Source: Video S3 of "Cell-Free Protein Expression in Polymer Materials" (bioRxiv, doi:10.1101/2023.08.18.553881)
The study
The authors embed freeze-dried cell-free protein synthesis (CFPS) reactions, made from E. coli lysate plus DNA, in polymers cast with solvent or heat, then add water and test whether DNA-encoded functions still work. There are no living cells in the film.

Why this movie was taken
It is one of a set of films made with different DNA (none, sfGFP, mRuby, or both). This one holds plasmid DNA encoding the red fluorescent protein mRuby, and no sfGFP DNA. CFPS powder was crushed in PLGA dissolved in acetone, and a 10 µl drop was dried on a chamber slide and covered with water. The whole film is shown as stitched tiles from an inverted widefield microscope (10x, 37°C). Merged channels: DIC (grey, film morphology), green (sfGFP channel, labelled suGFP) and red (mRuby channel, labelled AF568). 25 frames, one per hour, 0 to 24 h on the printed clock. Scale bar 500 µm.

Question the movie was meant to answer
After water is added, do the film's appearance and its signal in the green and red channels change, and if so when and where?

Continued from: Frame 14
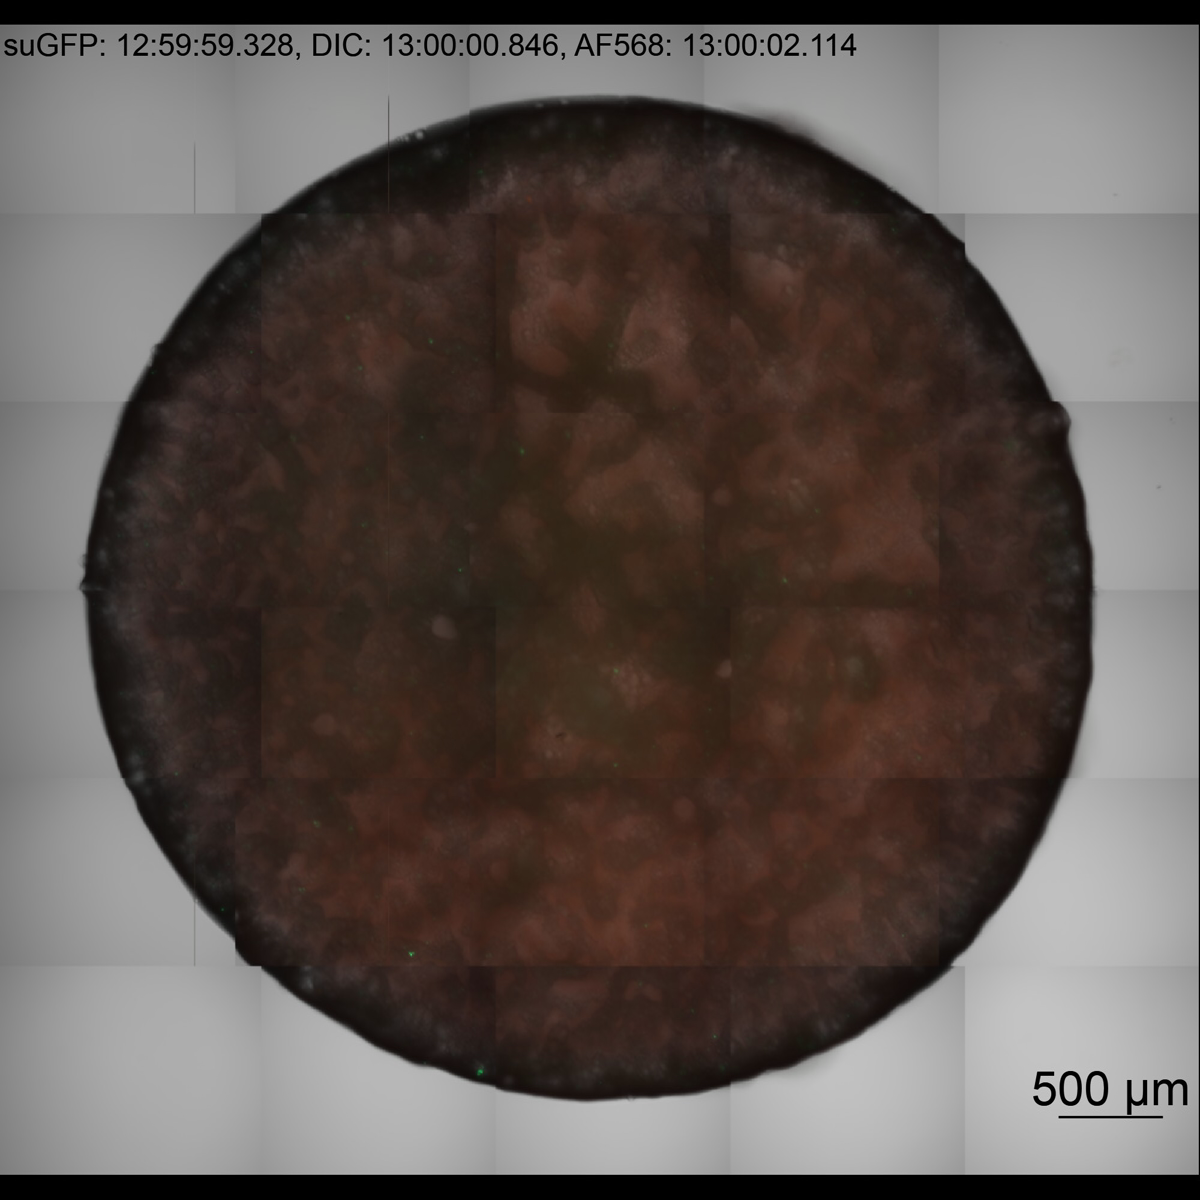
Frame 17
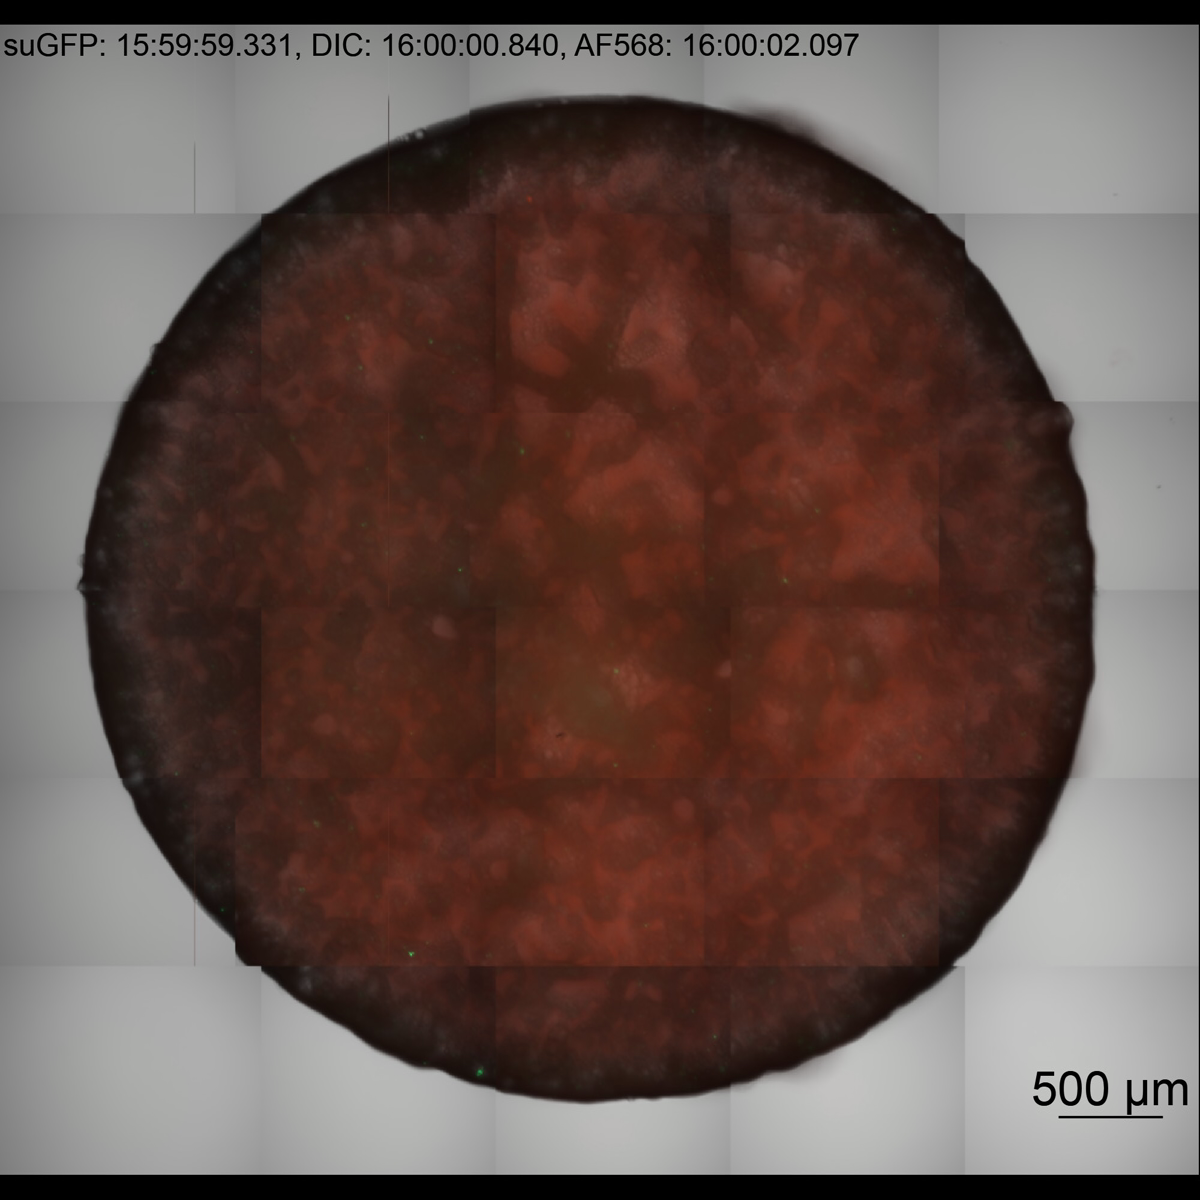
MRuby keeps accumulating across the film with no plateau by 16 h, but the pace has begun to ease. Its signal rises each hour, by slightly less each time after the steepest hours around 12–14 h. This need not mean that ribosomes are still translating, because mRuby made earlier could still be maturing.

The whole interior rises together, with the lower part slightly ahead. The spot furthest behind lies just left of the centre. The lower-central patch that looks less red has in fact risen almost as fast as its surroundings; it only looks different because its sfGFP-channel signal is strongest and mixes with the mRuby colour. As neighbouring left-hand areas differ little from the middle, distance from the edge, and so oxygen or water supply from outside, explains only a small part of the timing. The sfGFP channel stays level, so autofluorescence remains its likeliest source.

The outer rim is darker than the interior but gains mRuby with nearly the same timing, so it is thin, lysate-poor or strongly scattering rather than inactive. mRuby-channel haze in the blurred upper-right edge has more than doubled since 13 h. The softened film is probably bulging with its protein: the sfGFP film pushes out a larger, sfGFP-bearing bulge at its edge.

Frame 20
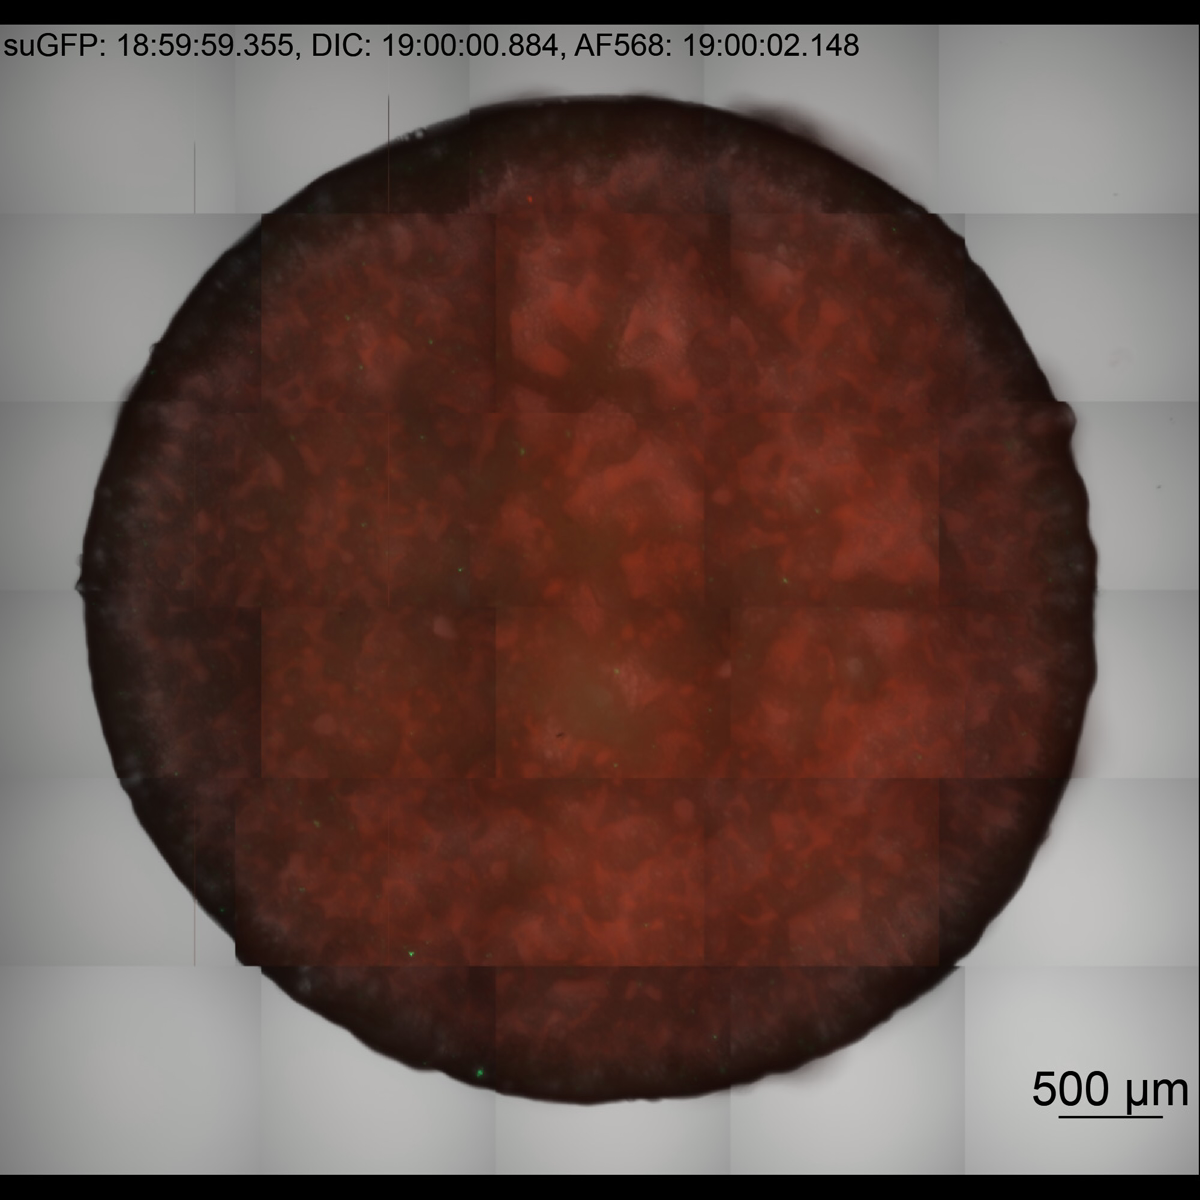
MRuby accumulation is slowing across the whole film. From 16 to 19 h each hourly gain is only about two thirds of the one before, in the centre and the outer lobes alike. The centre gains a little more (about 18%, against about 13% further out), with the area just left of the centre furthest behind. The redder look also owes something to further dimming of the DIC background, but the mRuby signal itself still rises.

The pattern fits one film-wide process running down, with the centre less than an hour behind, and gives little support to oxygen or water reaching the core much later. In free-solution CFPS, synthesis usually stops when energy or substrates run out or inhibitory phosphate builds up, so the late gain may be mostly maturation of mRuby already made. A smoothly shrinking gain over a few hours is compatible with mRuby's known maturation half-time of a few hours, but the frames cannot separate that from waning translation.

The central sfGFP-channel signal persists as mRuby rises over it, without falling. That gives no support to a green immature mRuby being converted, and still favours autofluorescence. The rim keeps gaining weakly. The upper-right haze gains mRuby signal faster than the film does, by more than a third, so the bulge is still extending or filling with protein.

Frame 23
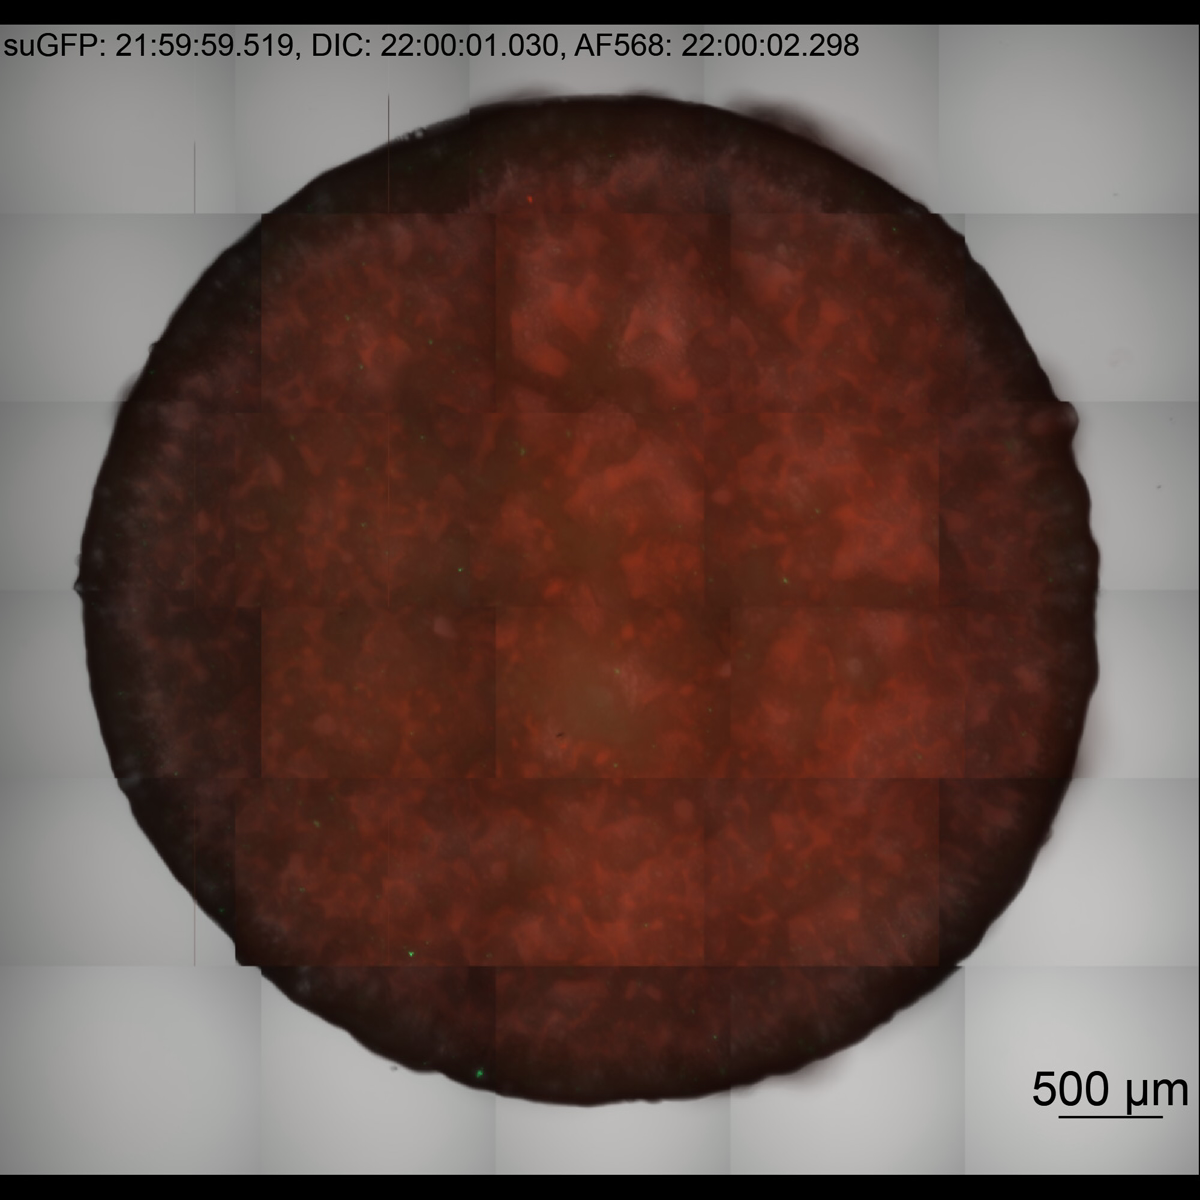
The film has nearly reached its mRuby plateau. From 19 to 22 h the lobes that lit up first gain only about 1% and the centre about 3%; the area just left of the centre still rises, by up to 10%. This fits a CFPS reaction that has run out of energy or substrates, or been inhibited by its by-products, with most of its mRuby already matured. A balance between slow production and bleaching or loss would look the same.

mRuby also keeps its lobed pattern, so most of what has been made is probably held in the PLGA pores rather than mixing freely. Only a trace of extra signal has appeared in the surrounding water, in both fluorescence channels; it may be stray light or a little diluted leakage. The central sfGFP-channel signal persists without a clear trend, as expected of stable autofluorescence.

The polymer still creeps slightly: the bulge on the upper-right edge extends and gains mRuby signal, the upper-left edge blurs, and the disc widens by a fraction of a percent, probably because water has plasticized PLGA at 37 °C.

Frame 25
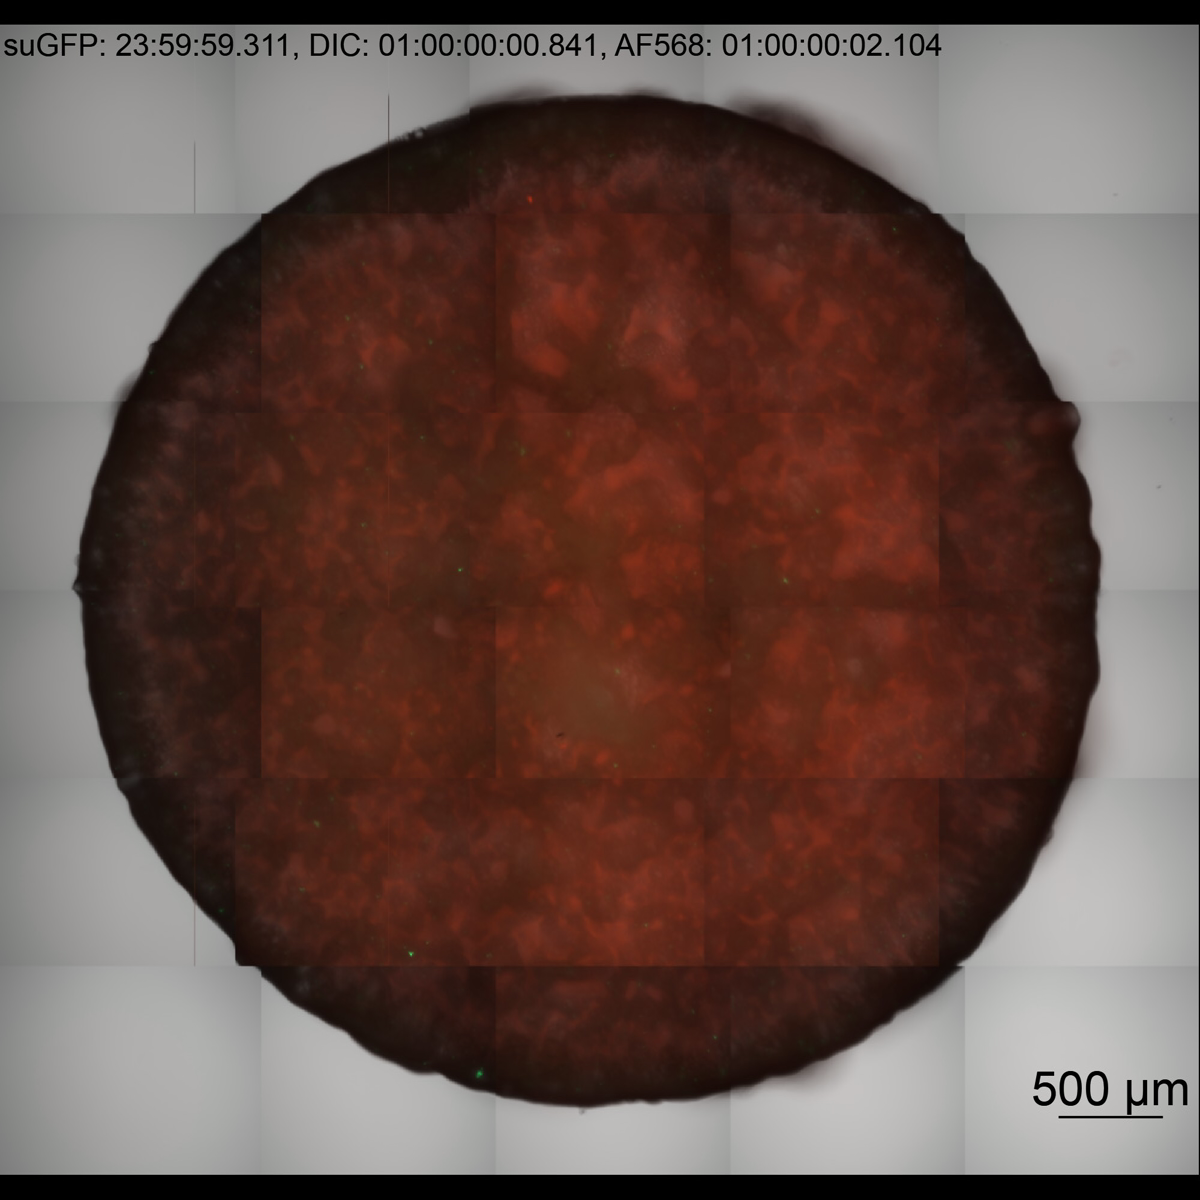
The film has settled at its mRuby plateau: from 22 to 24 h the centre holds level, the last lagging area left of the centre gains about 2%, and the early-lit lower and right interior dims by about 1%. Net accumulation has therefore stopped, most likely because the CFPS reaction is exhausted or inhibited. The slight dimming could be bleaching, a little loss or deepening opacity. mRuby is otherwise stable and still held in the PLGA pores. The sfGFP-channel background persists in the centre.

The rim stays darker than the interior, at roughly a third of its mRuby signal. The disc has widened by only about 1.7% since 1 h, and mRuby-bearing haze persists at the edges, which fits slow softening and swelling of wet PLGA more than film breakdown.

Over the day, water restructured the film within an hour, but mRuby emerged only at 9–10 h and was half-built at about 13 h. The matching sfGFP film was half-lit before 4 h, so slow wetting is unlikely to set the delay; mRuby's slow, oxygen-dependent chromophore maturation is the better candidate, perhaps with slower synthesis. The no-DNA film ends with about a tenth of this mRuby-channel signal, so most of it depends on the plasmid.

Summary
The film holds freeze-dried E. coli transcription and translation machinery with mRuby plasmid inside PLGA. Water should revive it by dissolving the reactants, letting polymerase and ribosomes make mRuby, which then matures using oxygen. Within 1 h, water turned the translucent disc opaque and lobed, probably by osmotic pore formation and polymer phase separation. By about 4–6 h the gas bubbles had lost their dark edges, consistent with cavities flooding. mRuby-channel signal left its flat early level at about 9 h, tripled by 10 h, reached half its final level at about 13 h and levelled off by about 21–22 h, probably because the reaction was exhausted or inhibited. The lower and right interior led and the area just left of the centre came last, but most of the film rose within about 1.3 h of itself. The rim rose with nearly the same timing to about a third of the interior level. The film widened by about 1.7% after 1 h and mRuby-bearing haze bulged at its edge as the wet polymer probably softened. The frames cannot separate slow synthesis from slow maturation.

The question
The movie answers clearly for appearance: the film changes strongly between 0 and 1 h, then more gradually (0 and 4 h frames). It also shows clearly that mRuby-channel signal rises across the interior and more weakly in the rim: near absent at 4 h, broad at 13 h, stronger at 19 h and level at 24 h. The sfGFP channel loses most of its diffuse starting background within 1 h, then regains a weak signal, slowly from about 2 h and fastest at 8–10 h, mainly in the centre, and changes little after about 11 h while mRuby climbs. The film without DNA shows the same sfGFP-channel rise, so that signal is background. In the mRuby channel it stays almost flat to 13 h and ends at about a tenth of this film's signal, so the rise here very probably needs the plasmid. Amounts are approximate because they come from merged, display-scaled channels.

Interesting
1. mRuby appears many hours after visible wetting, and about 9 h behind sfGFP in the matching film (half-rise about 13 h against 3.7 h). In the film holding both DNAs, the mRuby lobe also lags the sfGFP lobe. Slow wetting is therefore an unlikely cause. mRuby's half-maturation of 2.8 h (PMC2633614), against minutes for sfGFP (PMC8938947), points to the chromophore, but seems too short alone; scarce oxygen or slower synthesis may add to it. The lag is well supported; its cause is a guess. Tracking mRNA with a fluorescent aptamer, blotting for total mRuby and varying oxygen would separate these.

2. The sfGFP-channel autofluorescence rises fastest at 8–11 h, with or without DNA, just as mRuby takes off. Perhaps the lysate's oxygen use falls then, oxidizing flavins and letting waiting mRuby mature. The coincidence is clear, the link a guess. An oxygen probe and spectral imaging, with a chromophore-dead mRuby control, would test it.

3. mRuby keeps its lobed pattern to 24 h, with only a trace of signal in the surrounding water, which may be stray light or leakage. Pores may hold the protein, though lobes may only scatter less. The bulging edge carries mRuby, as a larger bulge carries sfGFP in the sfGFP film. I am moderately confident of retention. Photobleaching recovery, confocal sections and assaying the water for mRuby would test it.

